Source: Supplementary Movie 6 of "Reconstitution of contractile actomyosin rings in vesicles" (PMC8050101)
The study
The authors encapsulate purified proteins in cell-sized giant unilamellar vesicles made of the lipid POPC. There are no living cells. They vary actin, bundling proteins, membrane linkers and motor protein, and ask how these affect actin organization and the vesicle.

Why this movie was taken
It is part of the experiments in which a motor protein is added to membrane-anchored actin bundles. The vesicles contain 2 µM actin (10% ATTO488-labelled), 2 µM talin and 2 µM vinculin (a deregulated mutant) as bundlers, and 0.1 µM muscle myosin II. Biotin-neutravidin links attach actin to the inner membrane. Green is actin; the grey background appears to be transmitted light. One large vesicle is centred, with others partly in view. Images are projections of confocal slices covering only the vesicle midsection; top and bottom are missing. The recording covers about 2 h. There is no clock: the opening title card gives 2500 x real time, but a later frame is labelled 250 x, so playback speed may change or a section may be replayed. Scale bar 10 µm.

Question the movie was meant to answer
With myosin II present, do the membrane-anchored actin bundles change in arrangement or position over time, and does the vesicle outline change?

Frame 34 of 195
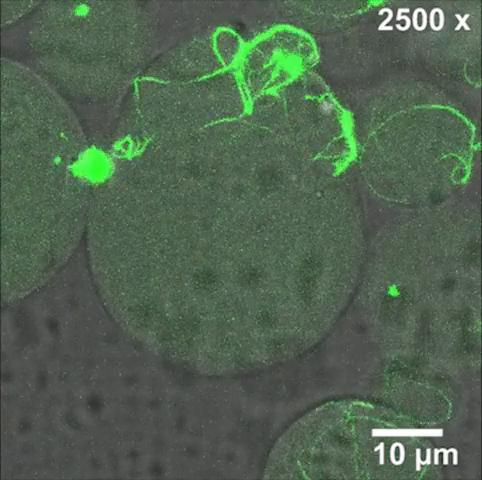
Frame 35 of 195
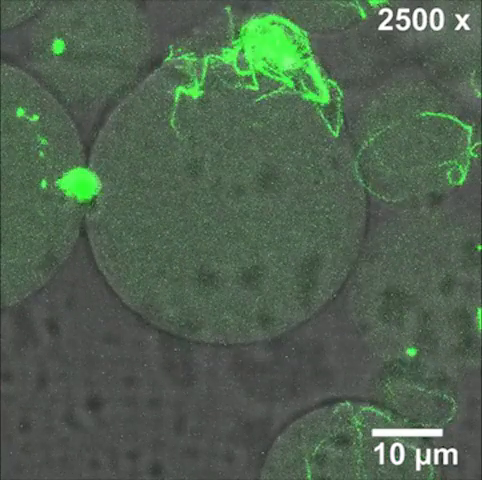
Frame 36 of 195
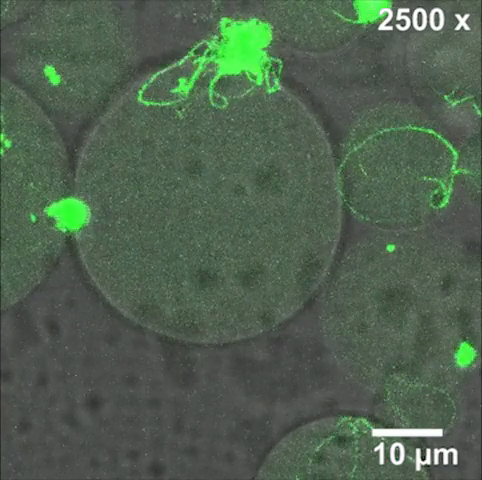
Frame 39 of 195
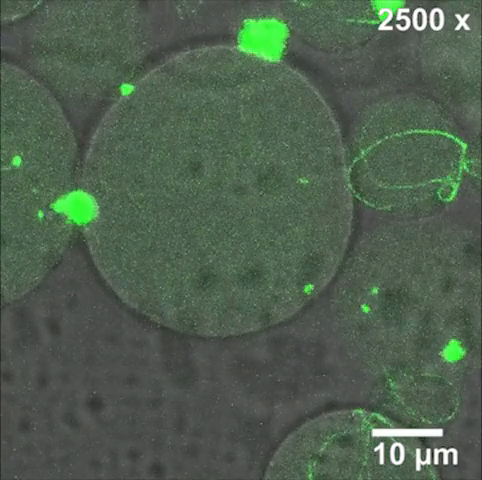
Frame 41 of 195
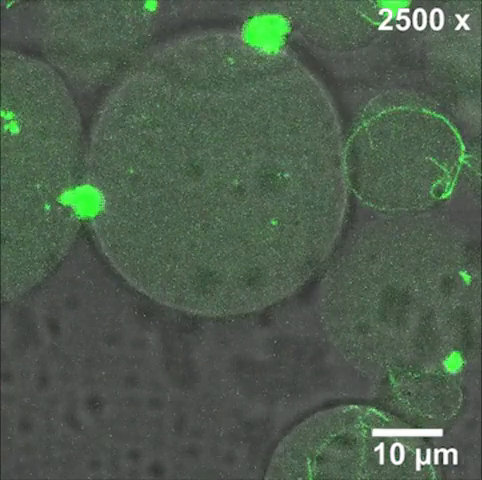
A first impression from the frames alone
The broad cap shrinks to the width of the aggregate while the body does not inflate. Seen: in frame 34 the vesicle is a body about 40 µm wide carrying a broad actin-rich cap. By frames 35-36 the body is a smooth circle of about the same width, and the aggregate, about 8 µm across, projects beyond it. End-to-end length including actin falls only a little, from about 50 to 47 µm. Inference: if volume were conserved and the cap emptied into the body, the body should swell; it does not. The cap may have become a small actin-filled bud or a separated daughter, or its volume may have leaked or moved out of section. This would be a stronger shape outcome than the transient furrow.

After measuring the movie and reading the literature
Actin cap collapses into a small bud
As motor-driven actin collapses to one spot, the cap of one artificial cell shrinks to a small actin-filled lump on the outside of a round body that gets no wider, which the authors already draw and attribute to membrane crumpled into that spot while the vesicle probably grows taller out of view.

What cannot be tested comes first: this vesicle has no full-height stack and no membrane dye in the open material, so cause and topology remain inferred.

The observation is real, in one vesicle and one event; the slow section of the movie replays it. In frame 34 a round body 40.4 µm across carries a broad actin-rich cap. By frame 36 the outline is 40.1 x 41.8 µm, and over frames 37-41 the body is 38-40 µm wide. Length including actin falls from 50.2 to 46.4 µm, then 44.6 µm by frame 41. The aggregate condenses from 11.4 to 6.2 µm equivalent diameter and from frame 37 lies wholly outside the circle fitted to the body. Fixed dirt moves at most one pixel, so stage drift is not responsible.

The reader's puzzle is where the cap went. The projected area was already falling, from 1851 µm2 at frame 21 to about 1190-1280 µm2 at the end. The authors report this effect: contraction crumples membrane into one point, removing area while volume is largely preserved, and a slightly deflated vesicle becomes more spherical. They outline the small lobe in Fig. 5a, show a DIC view of this lump and a dye-labelled example, and give two further vesicles with falling section area. Section area therefore falls in 3 of 3 vesicles with values.

My measurements fit that account without proving it. The dark outer rim strengthens as the cap empties. If the end state is a sphere, equal volume needs a starting height near 27 µm and loss of about 330 µm2 of membrane. That is flatter than 'slightly deflated' suggests. The side view in Supplementary Fig. 13 shows only that the height exceeded roughly 19 µm, which does not decide. Lumenal green falls from 30 to about 22, against simple water loss, but other vesicles fluctuate too, so this is weak and some leakage is possible.

The bud reading is right and published; the out-of-plane reading is the authors' own. The separated-daughter reading lacks positive evidence: the lump stays within about 1 µm of the moving body, with no dark gap, although blur or adhesion could hide separation. PMC11607352 credits the source with this kind of actin-filled out-bud. What remains is a time course for one vesicle. A full-height membrane-dye stack would settle the volume question.

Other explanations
Causes of the missing area (with 78% above, sum 100%):
A. Leakage through pores under tension, about 10%. For: shrinks the body without concentrating the lumen. Against: no sudden loss; lumen stays about 22 versus 2.6-3.0 outside. A partial contribution is quite possible.
B. Water loss, about 6%. For: area falls. Against: lumen dims, whereas loss from a spherical start would raise it about 1.8-fold. Uptake of monomer and bleaching limit this test.
C. Vesicle rising out of the imaged slab or focus change, about 3% alone. For: the rim change, and the body moves in the field. Against: fixed dirt moves at most 1 px, in-plane shape changes, and the image is a projection through a slab, not one slice. A rise of the equator is part of the main explanation.
D. Other or unknown, about 3%.
Separate question, topology of the lump: attached bud or membrane-wrapped lump at the rim about 94%; pinched-off daughter about 4%; actin expelled by rupture about 2%. The aggregate stays 148-161 px from the body centre over frames 36-41 while that centre moves about 25 px, and its near edge lies within about 1 µm of the body edge; green along the path does not drop to outside levels (18.2-20.4 against lumen 20.9-22.3). Blur from the saturated aggregate could hide a thin gap, and a daughter stuck to its mother would track too, so this does not exclude scission.

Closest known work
PMC8050101 (source, opened; results and discussion passages, Fig. 5, Supplementary Figs. 13 and 14): same vesicle, same bud, same section-area effect and explanation. What is left: a time course for this vesicle and a membrane/volume budget, both refinements.
PMC11607352 (opened, keyword passages): reports an actin-filled membrane out-bud and says the source already reported this type of deformation, from bundles sliding to one side and collapsing into a condensate. Differs: Min proteins, fascin, bud formation not recorded.
PMC11236970 (opened, keyword passages): light-activated actomyosin cortex; deformation depends on actin architecture; no bud found in those passages.
PMC4709586: search listing only, not opened. Tsai et al. 2011: named in the source as showing condensation of encapsulated actomyosin into clusters; not opened.

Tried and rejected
RANSAC circle fit to the whole outline was misled by neighbours and cap; replaced by polar outline plus lower-arc fit. Row-width profile abandoned because rows run into touching vesicles. Lumenal intensity as a volume gauge: weak, since other vesicles also fluctuate. Gap test between lump and body: no gap seen, but it has no positive control and blur limits it. My first report called the image one optical section; it is a projection of a partial stack, and I have corrected that. Movie 7 is not a matched myosin control.

